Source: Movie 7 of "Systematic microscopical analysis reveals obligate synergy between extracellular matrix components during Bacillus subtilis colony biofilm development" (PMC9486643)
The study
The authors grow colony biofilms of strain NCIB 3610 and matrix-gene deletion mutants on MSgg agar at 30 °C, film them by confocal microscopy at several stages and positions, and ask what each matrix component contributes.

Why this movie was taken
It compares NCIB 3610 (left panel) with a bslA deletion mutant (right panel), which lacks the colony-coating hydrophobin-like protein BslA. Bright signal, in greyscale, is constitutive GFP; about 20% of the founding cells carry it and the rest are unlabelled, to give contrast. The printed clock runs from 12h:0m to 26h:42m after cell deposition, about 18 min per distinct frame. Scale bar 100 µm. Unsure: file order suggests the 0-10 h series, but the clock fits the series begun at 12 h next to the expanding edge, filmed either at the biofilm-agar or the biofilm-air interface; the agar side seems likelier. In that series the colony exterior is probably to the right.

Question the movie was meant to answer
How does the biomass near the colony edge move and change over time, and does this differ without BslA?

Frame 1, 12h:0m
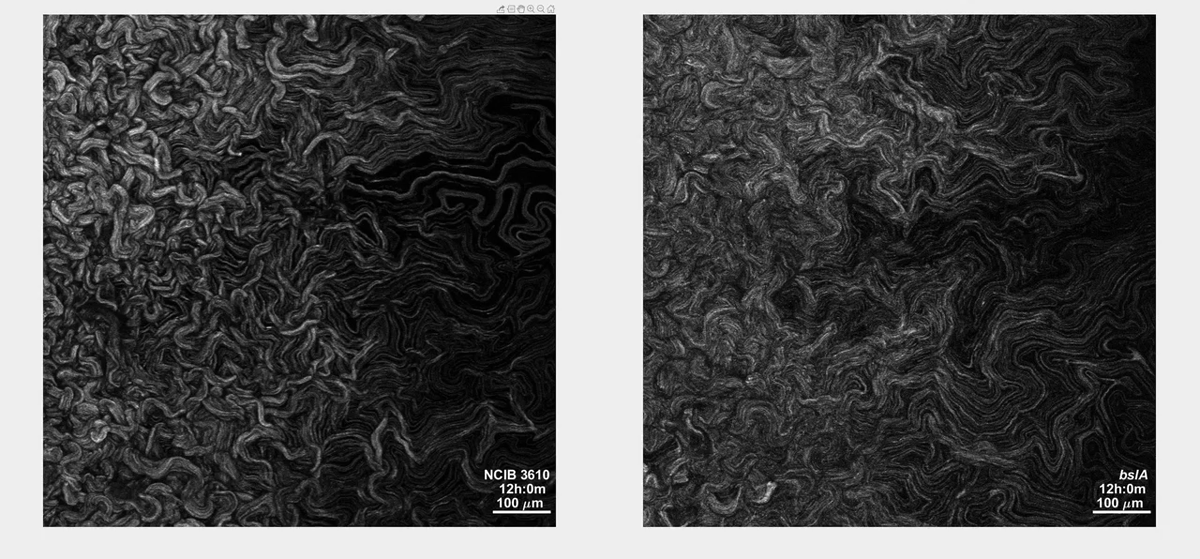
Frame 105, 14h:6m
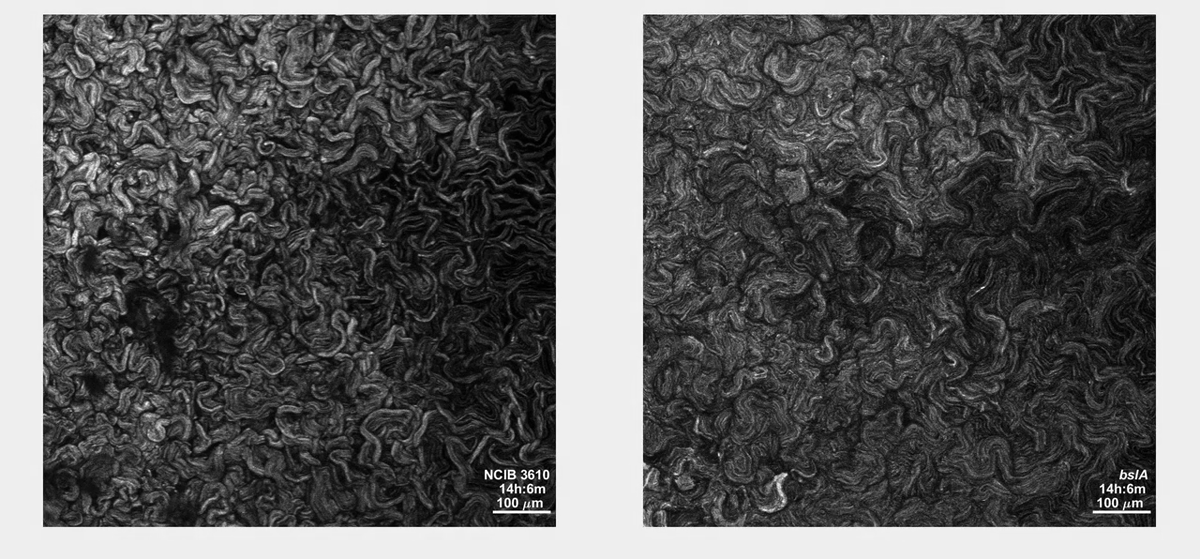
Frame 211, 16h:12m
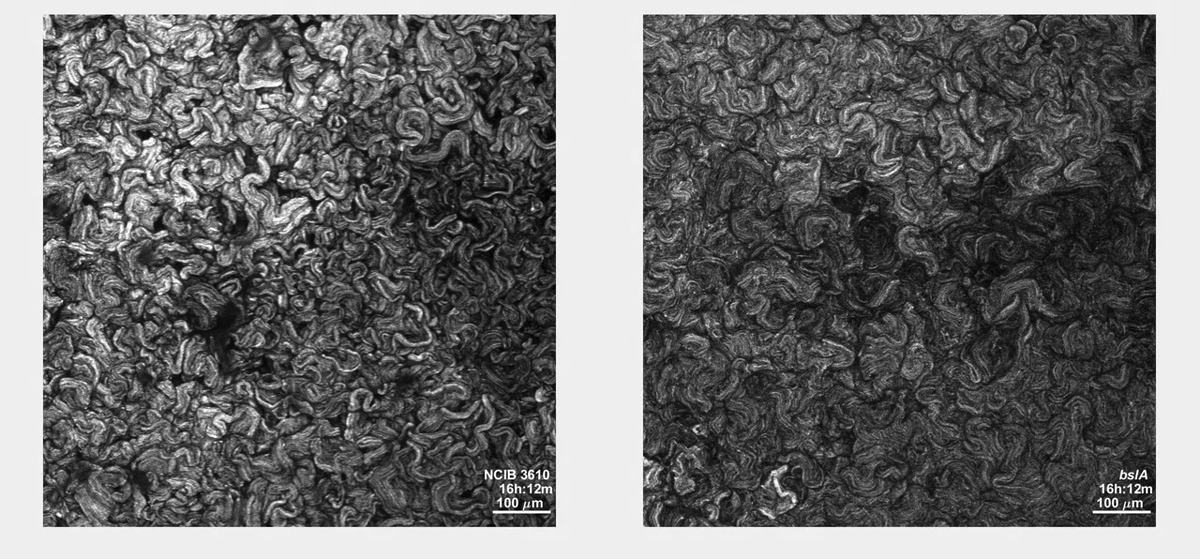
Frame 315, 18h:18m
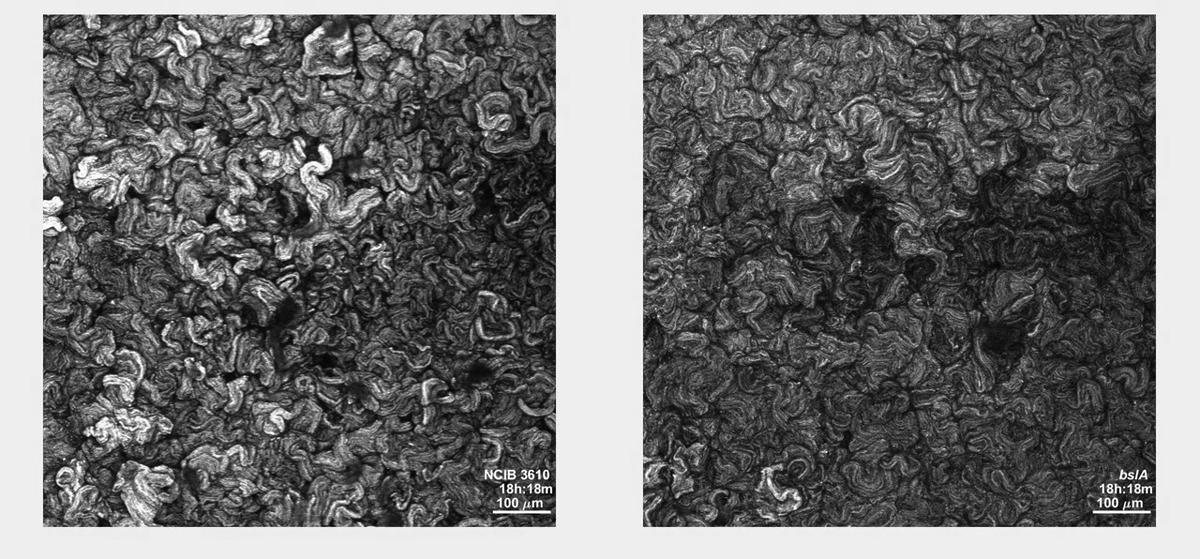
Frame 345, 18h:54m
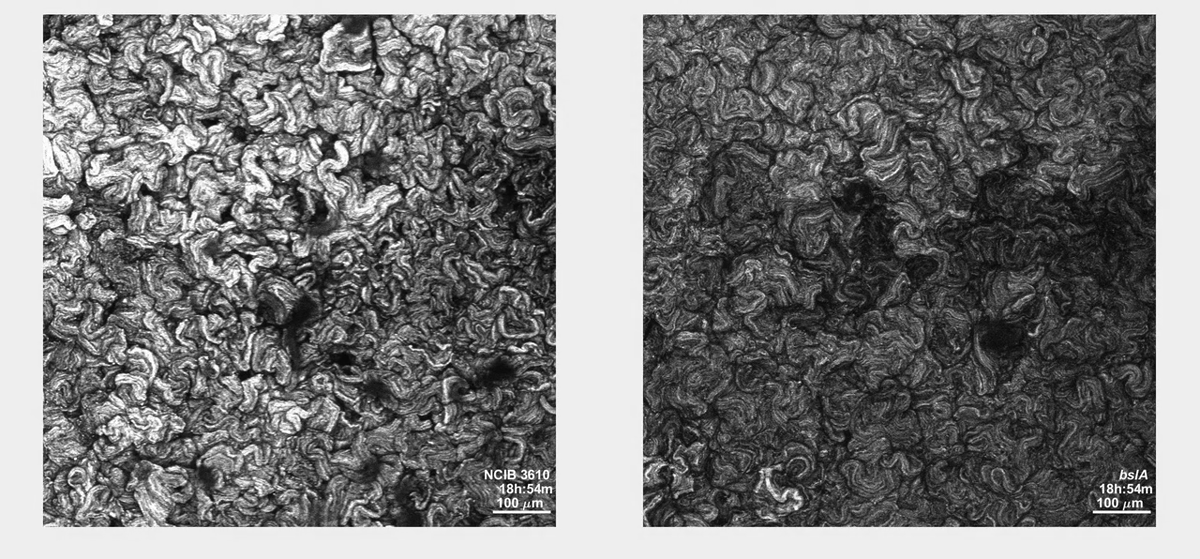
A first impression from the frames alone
The zone of motion and folding sweeps outward several times faster than the biomass itself moves, like a compaction front. Seen: interior bundles move at about 50 µm/h while the outermost mat is nearly still. Mid-field joins by about 13h:30m and the outer part by about 15h:18m, and outward-running strands collapse into zigzags and loops as each region is recruited. Inference: recruitment crosses roughly half of the ~0.9 mm field (judged from the scale bar) in under two hours, or about 200 µm/h or more, while material moves at 50-70 µm/h. This resembles a compaction front in which each region yields only when its neighbour has packed up behind it. For such a front, material speed divided by front speed should equal the compressive strain left behind, here about a quarter. Buckling of growing chains under friction is known; a propagating front with that strain relation is not mentioned in the background. A gradual growth gradient could look similar at 18 min sampling.

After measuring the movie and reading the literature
Wave of restarted motion in a growing biofilm
In one wild-type Bacillus subtilis biofilm, tissue that had stopped moving started sliding outward again along a front travelling at about 210 µm/h, four times faster than the tissue itself; most of the straight strands had already lost their alignment before it arrived, and a second wild-type movie showed a weaker version.

Chains of Bacillus subtilis at a colony edge grow fast over fresh agar. The question was whether the tissue behind them then moves as a compaction front, folding as each region is pushed into motion. The tests that would settle the mechanism could not be run: the edge is outside this field, and the images are projections without thickness, adhesion or stress.

The motion front is real in this movie. In the wild-type panel, tissue starts moving along a sharp boundary that advances at 211 µm/h (r2 0.989, 12 of 12 image rows agree), while tissue behind it moves at 53 µm/h. All 78 trackable patches show an arrival, so resident tissue is recruited and not overrun. Still and moving zones share frames, which excludes drift. Neighbouring patches come closer along the direction of travel (median lowest ratio 0.72, uneven, biased low by its definition) and not across it.

The folding claim fails on the measure available. In 35 outer patches, strands lose their outward alignment one to two hours before the front arrives, while almost stationary; passage changes alignment little. Finer or out-of-plane folding at the front is not excluded. The bslA panel loses alignment too, with slow motion and no comparable front. Growth in place after the tissue stalls, known for chains under friction, is the simpler cause. The agreement of shortening with the speed ratio cannot single out compaction, since any steadily travelling velocity profile gives it.

What sets the pace? One other wild-type movie, mmc3, shows the edge. It advances at 229 µm/h; the slowest tissue follows at 170 µm/h, 2.5-2.8 h behind, after losing alignment. The restart there is weak, 25-35 µm/h, and common velocity offsets make its size uncertain. The band-centre measure in the main movie gives 135 µm/h, though it runs into the field boundary. So an edge-linked sequence (laid down, stalled, restarted) is the best reading at about even odds. A push from behind may contribute. In the bslA movie mmc19 speed decays and no slow band forms between two moving zones. Two bslA cases cannot show that BslA is the cause.

The source paper reports the interior speed (0.87 µm/min), the edge speed (4.25 µm/min), restricted movement inside the edge, and no translation in mutants. It describes interior biomass entering and crossing the field, and reports no front or strain. By content this is its Movie 25, filmed at the air side. The nearest opened papers cover chain buckling and an active zone at the edge, not this restart. The literature search was short.

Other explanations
1. Compaction front, each region yielding when its neighbour has packed up behind it. For: sharp front, nearly constant speed, resident tissue recruited, real radial shortening. Against: alignment is lost 1-2 h early in the 35 outer patches and changes little at the front. Neither for nor against: shortening equal to material speed / front speed follows for any steadily travelling velocity profile, so the match near 0.25 is not a test. Missing test: stress or adhesion, or changed agar stiffness. About 38%; it can be combined with the edge-linked timing.
2. Stage or agar drift. Against: moving and still zones share frames. About 2% for the main-movie front; higher for the amplitude in mmc3.
3. Upper tissue running over a lower mat in a maximum projection. Against: patches stay trackable, and an invasion would advance at material speed. Shear between layers cannot be tested in projections. About 6%.
4. Smooth growth gradient with no front. Against: each patch goes from near rest to over 45 µm/h in about 1-1.5 h at position-dependent times. About 4%.

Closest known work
Nearest: PMC9486643 (source, opened): same movie, same material speed, and restricted movement with bundling behind the edge. What is left as new is the moving restart front, its speed, and the fact that resident tissue is recruited.
PMC6533293 (opened at selected passages): buckling of growing B. subtilis chains under friction, propagating buckles, stress slowing the centre, vertical lift-off. Same: growth-driven folding in place. Differs: no later restart front in the passages read.
PMC6491038 (opened at selected passages): B. subtilis biofilm with a roughly 1 mm peripheral zone of matrix production, peak expansion 0.22 mm/h, swelling model. Same: edge-linked zone, similar speed. Differs: no tracked tissue velocity or stalled band in the passages read.
PMC6453567, PMC12106844, PMC4403855: search abstracts only, not opened.

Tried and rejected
Using the match of strain to speed ratio as proof of compaction: rejected, it follows from geometry. Per-position time minimum in mmc3: unreliable, because a common dip near 16.75 h was picked up in 7 or more of 12 columns; replaced by the spatial minimum. The same script crashed on mmc19 and was rewritten. First tracking run on mmc3 and mmc19 returned nothing; redone at half resolution. Absolute brightness was not used, because it fluctuates between frames. Band-centre speed of 135 µm/h in the main movie is biased by the field boundary but is reported. bslA is not motionless: the right panel has interior speeds up to 11 µm/h with a near-still band at 12.45 h, and mmc19 keeps 13-23 µm/h in its outer part at 16-17 h; neither develops into a travelling restart. Agar-side movies were not tracked; tapA, sipW, tasA and epsH air-side movies were not opened.

